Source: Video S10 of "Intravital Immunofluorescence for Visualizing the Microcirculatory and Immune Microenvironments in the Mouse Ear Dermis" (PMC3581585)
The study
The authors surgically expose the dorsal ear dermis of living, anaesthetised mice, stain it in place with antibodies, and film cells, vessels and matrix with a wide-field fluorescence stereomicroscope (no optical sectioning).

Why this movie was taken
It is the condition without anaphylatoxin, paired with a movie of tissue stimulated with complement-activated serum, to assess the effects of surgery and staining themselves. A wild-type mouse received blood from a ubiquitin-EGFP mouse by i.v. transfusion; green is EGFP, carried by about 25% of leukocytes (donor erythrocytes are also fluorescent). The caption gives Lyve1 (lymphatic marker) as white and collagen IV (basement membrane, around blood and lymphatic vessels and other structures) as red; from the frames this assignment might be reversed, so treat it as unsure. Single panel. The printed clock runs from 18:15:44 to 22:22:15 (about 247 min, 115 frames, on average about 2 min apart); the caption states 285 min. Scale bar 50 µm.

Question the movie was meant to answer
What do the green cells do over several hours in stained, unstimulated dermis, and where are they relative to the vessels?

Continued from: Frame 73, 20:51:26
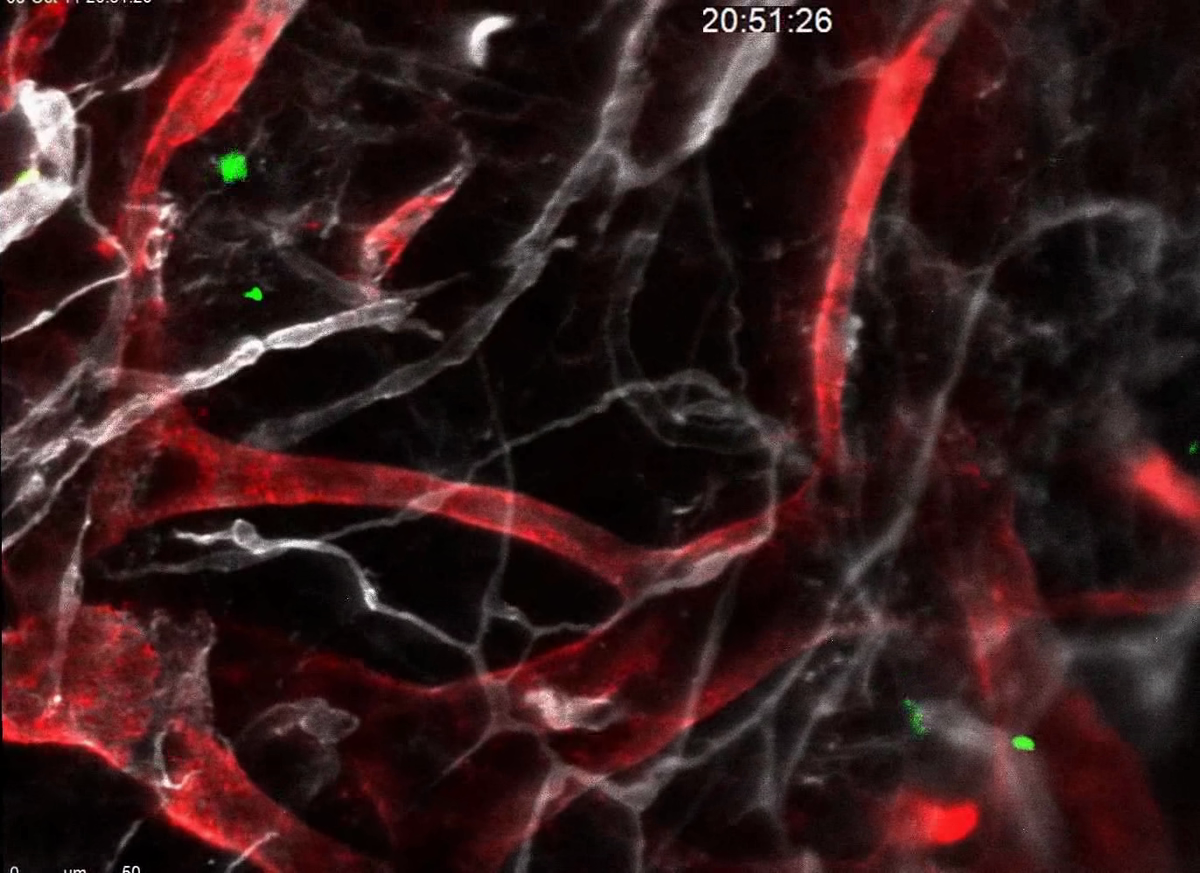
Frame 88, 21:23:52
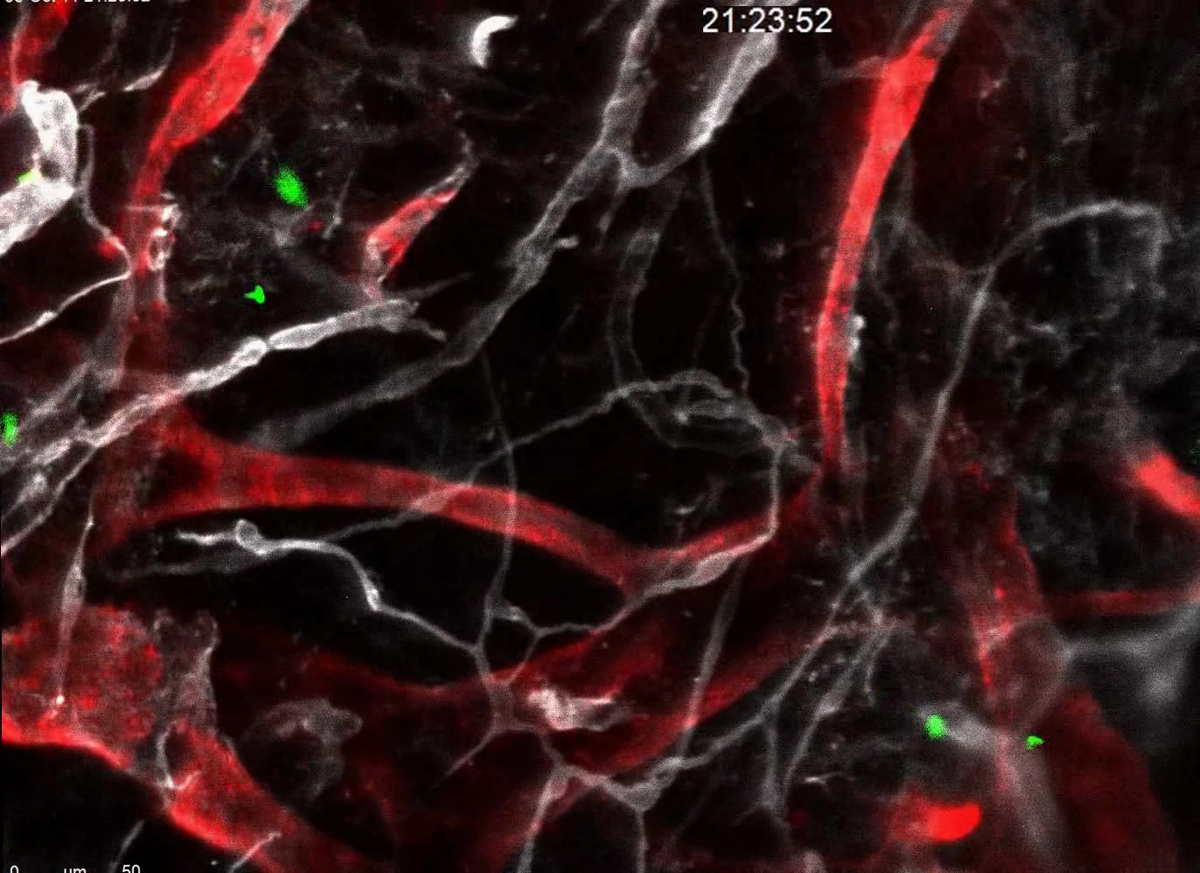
The main leukocyte repeats its slow stop-and-go search, about 1.4 µm/min overall, and now turns away from the broad vessel it was approaching. It creeps only about 8 µm by 21:13, then elongates and covers roughly 12 µm by 21:17 (about 3 µm/min) before slowing again. It ends near 17 by 11 µm, about 22 µm from its start, back in open matrix. With no vessel entry or sustained heading, a strong local gradient seems unlikely.

The motile cell across the field keeps shuttling around the small tube's blunt tip, reshaping as it goes: it travels at about 3 µm/min yet nets only some 8 µm, and by 21:23 is rounded about 18 µm from its 21:17 position. Two cells thus search locally without gathering. The compact object at the edge of the broad vessel stays there and starts to shrink and dim after 21:21, so it could be adherent, trapped or debris.

Another EGFP cell enters from the field's edge by 21:13, advances about 18 µm over a bundle of narrow tubes by 21:17, and is back at the edge by 21:21. Its position changes in small steps from frame to frame, so this is probably one cell crawling out and back. A separate signal over a broad vessel at 21:04 lasts only one frame. Motility is slightly more widespread, but recruitment remains sparse.

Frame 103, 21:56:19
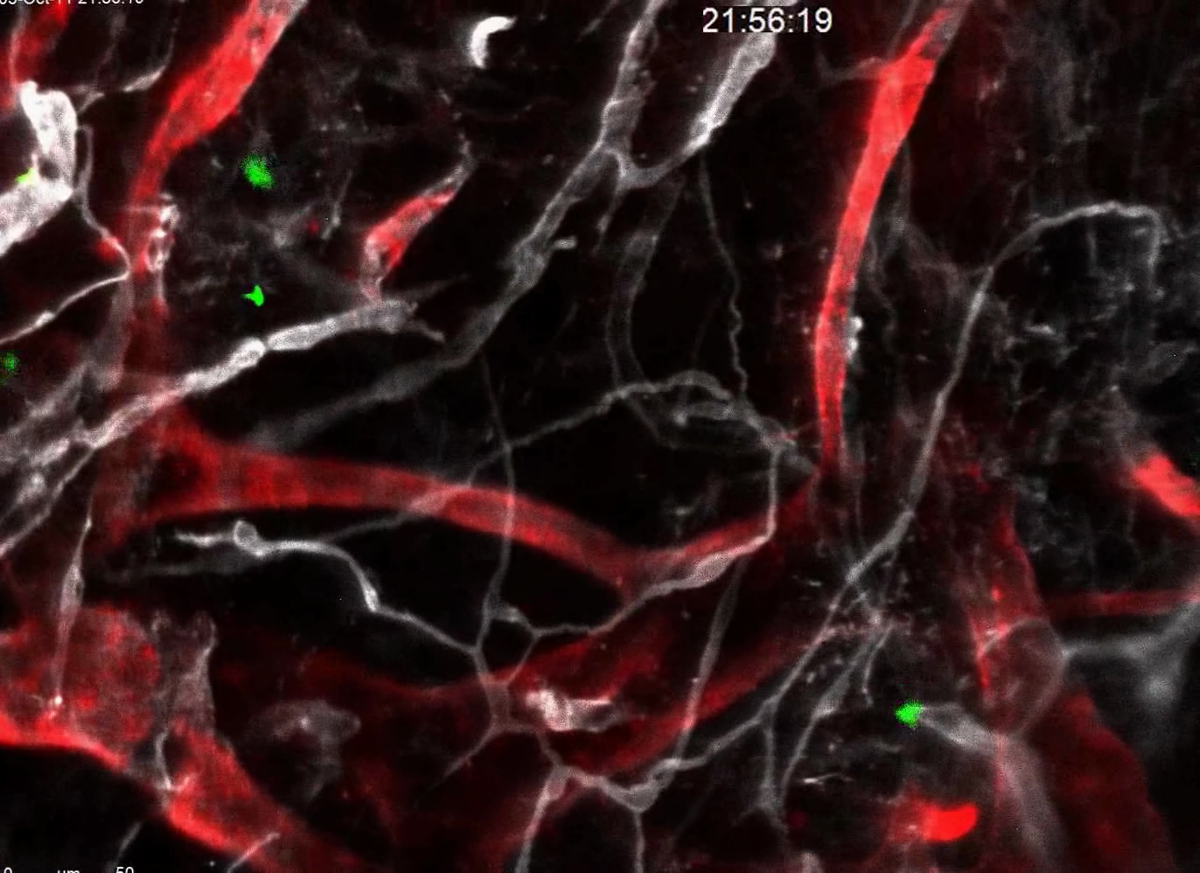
The main leukocyte now patrols one short stretch of matrix, shuttling along the same axis. It advances about 20 µm toward the neighbouring broad vessel by 21:34, is back near its start by 21:45, pauses, then sets out again. It covers roughly 60 µm, about 2 µm/min, for a net 13 µm, straying only about 1 µm to either side of its line. Retracing one line suggests a gap or fibre that guides it, without a lasting chemotactic cue.

The motile cell across the field also loops, leaving the blunt tip of a small tube, changing outline and touching the tip again by 21:56.

The compact object by the broad vessel was not debris or stably stuck: from 21:34 to 21:45 it changes outline and shifts about 21 µm along that vessel's course at roughly 2–3 µm/min, fading as it goes, and is not seen at 21:47. A faint spot some 23 µm farther along at 21:51 may be the same cell. If that vessel is lymphatic, this could be crawling inside it, as leukocytes do in lymphatic capillaries (PMC8161367), but movement above or below the wall would look the same.

Dim EGFP cells come and go at the narrow-tube bundle, a large bright cell beside a narrow tube at 21:41 lasts one frame, and the original compact object stays put. Cells are motile, without accumulating.

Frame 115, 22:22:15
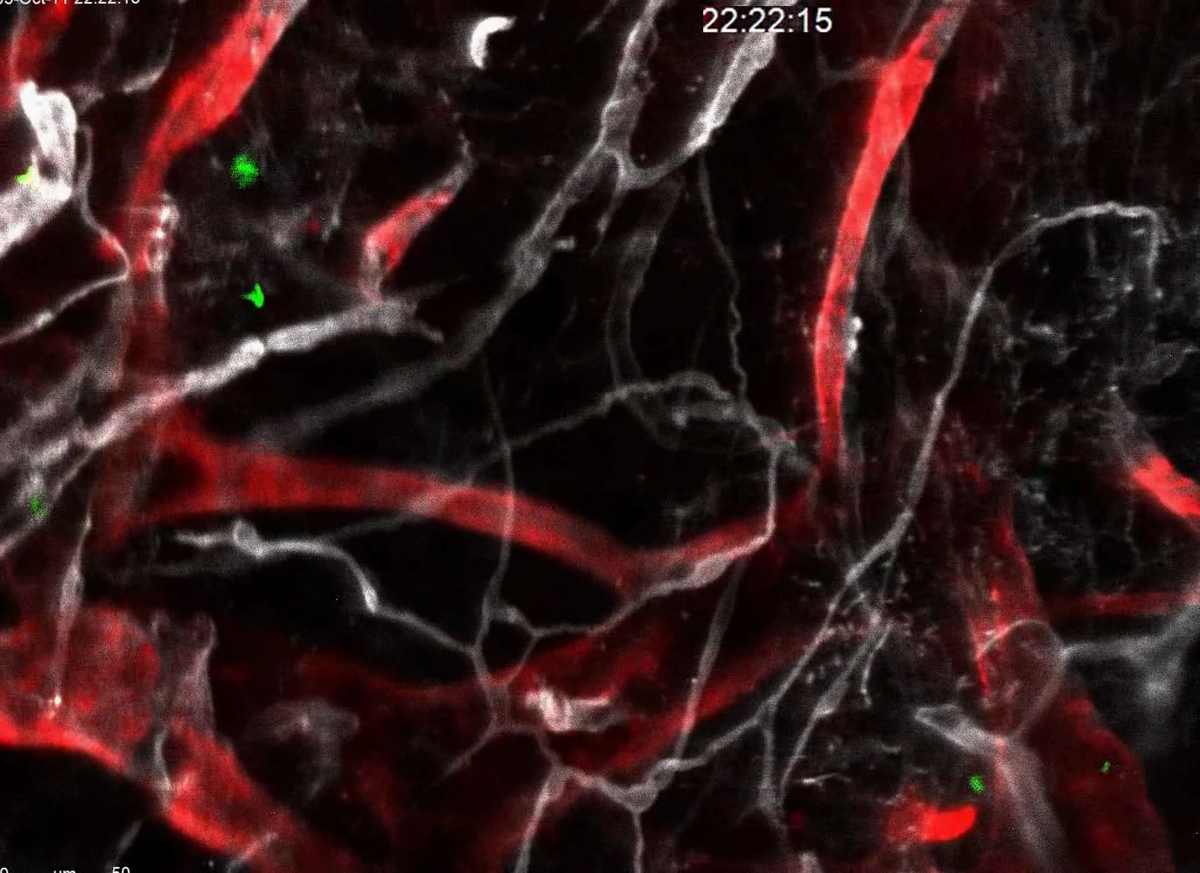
The dermis ends as it has been through the movie: individual leukocytes patrol but do not gather. The main leukocyte shuttles again, about 15 µm toward the neighbouring broad vessel by 22:04, stopping short of its wall, then back past its start by 22:17 before turning again. Its path of roughly 45 µm nets only about 5 µm. This shuttle runs along a new line, some 60° from the previous one, so no single fibre or gap can be steering the whole patrol.

The cell across the field breaks its loop. It crosses the small tube's blunt tip by 22:04, elongates, and by 22:22 lies nearly 40 µm from its 21:56 position, in matrix beyond the tube. It shrinks and dims, probably as it sinks deeper. A tiny signal over the broad vessel appears only at the end and is uninterpretable.

At the narrow-tube bundle, one dim cell advances about 40 µm in 13 minutes from 22:09, roughly 3 µm/min. That direct run suggests guidance along tissue structures, though a local cue is possible.

Over four hours, surgery and staining provoked little visible recruitment. Unlabelled leukocytes, most of the population, could still have arrived unseen.

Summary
The dermis is drained and supplied by two vessel systems: broad, uneven, sometimes blunt-ended vessels that look like Lyve1-bearing lymphatics, and narrow tubes and strands that look like collagen IV-wrapped capillaries (judged by shape, the reverse of the caption). Leukocytes leave the blood and crawl through the matrix between them. EGFP cells were few from 18:15. An early clump did not migrate and had almost faded by 19:42. Several bright cells appeared for a single frame each (18:41 to 21:41), probably blood-borne cells pausing or loose cells drifting over the exposed surface. From about 18:54 one leukocyte crawled into view. It roamed at nearly 5 µm/min from 19:22 to 20:03, crossing a narrow tube by 19:42 and reversing by 19:46, then slowed to about 1.5–2 µm/min and searched a small stretch of matrix until 22:22. A second cell across the field was motile from about 20:23, when tissue detail sharpened, and others moved at a narrow-tube bundle after 21:13. Cells reshaped and turned as amoeboid migrants do, but none gathered.

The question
The movie answers this partly. EGFP cells mostly wander singly with pauses and reversals, in the matrix between vessels, touching or crossing vessels without lasting accumulation. The frames from 19:42 to 19:46 show the main cell turning beside a narrow tube; those at 21:23 and 22:22 show it still in open matrix. Only about 3–8 EGFP objects are visible at any time, with no sustained rise. In the paired stimulated movie (Video S11), counted the same way in a field of similar size, they rise from about 5 to about 46 in 115 minutes, so this preparation alone recruits few labelled cells. That is one movie each. Wide-field imaging cannot show whether overlapping cells lie inside, above or below a vessel, so neither extravasation nor lymphatic entry is demonstrated. Unlabelled leukocytes are invisible, and the uncertain marker assignment limits vessel identity.

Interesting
1. The early clump lost about 70% of its signal by 18:41 and had nearly gone by 19:42, while the compact object stayed bright to 22:22 and the main leukocyte for over three hours. Bleaching alone is therefore unlikely; EGFP may have leaked from dying cells, or the clump may have left focus. Moderate confidence. Confocal z-stacks with a death dye and erythrocyte and leukocyte markers would test this.

2. The main leukocyte retraced one line to within about 1 µm from 21:23 to 21:56, then shuttled along another line some 60° away until 22:22. Collagen fibres or matrix gaps may channel each leg of its patrol; a weak, changing cue is possible. Low to moderate confidence, from one cell. Second-harmonic imaging of collagen and tracking of many cells could show whether paths follow fibres.

3. An EGFP cell shifted about 21 µm along a broad vessel from 21:34 to 21:45, fading until it was lost, with a faint possible reappearance farther along at 21:51. It could be crawling inside a lymphatic, as leukocytes do in lymphatic capillaries (PMC8161367), or along its outside before sinking. Low confidence. Optical sectioning with verified Lyve1 staining and a lumen tracer would locate it.

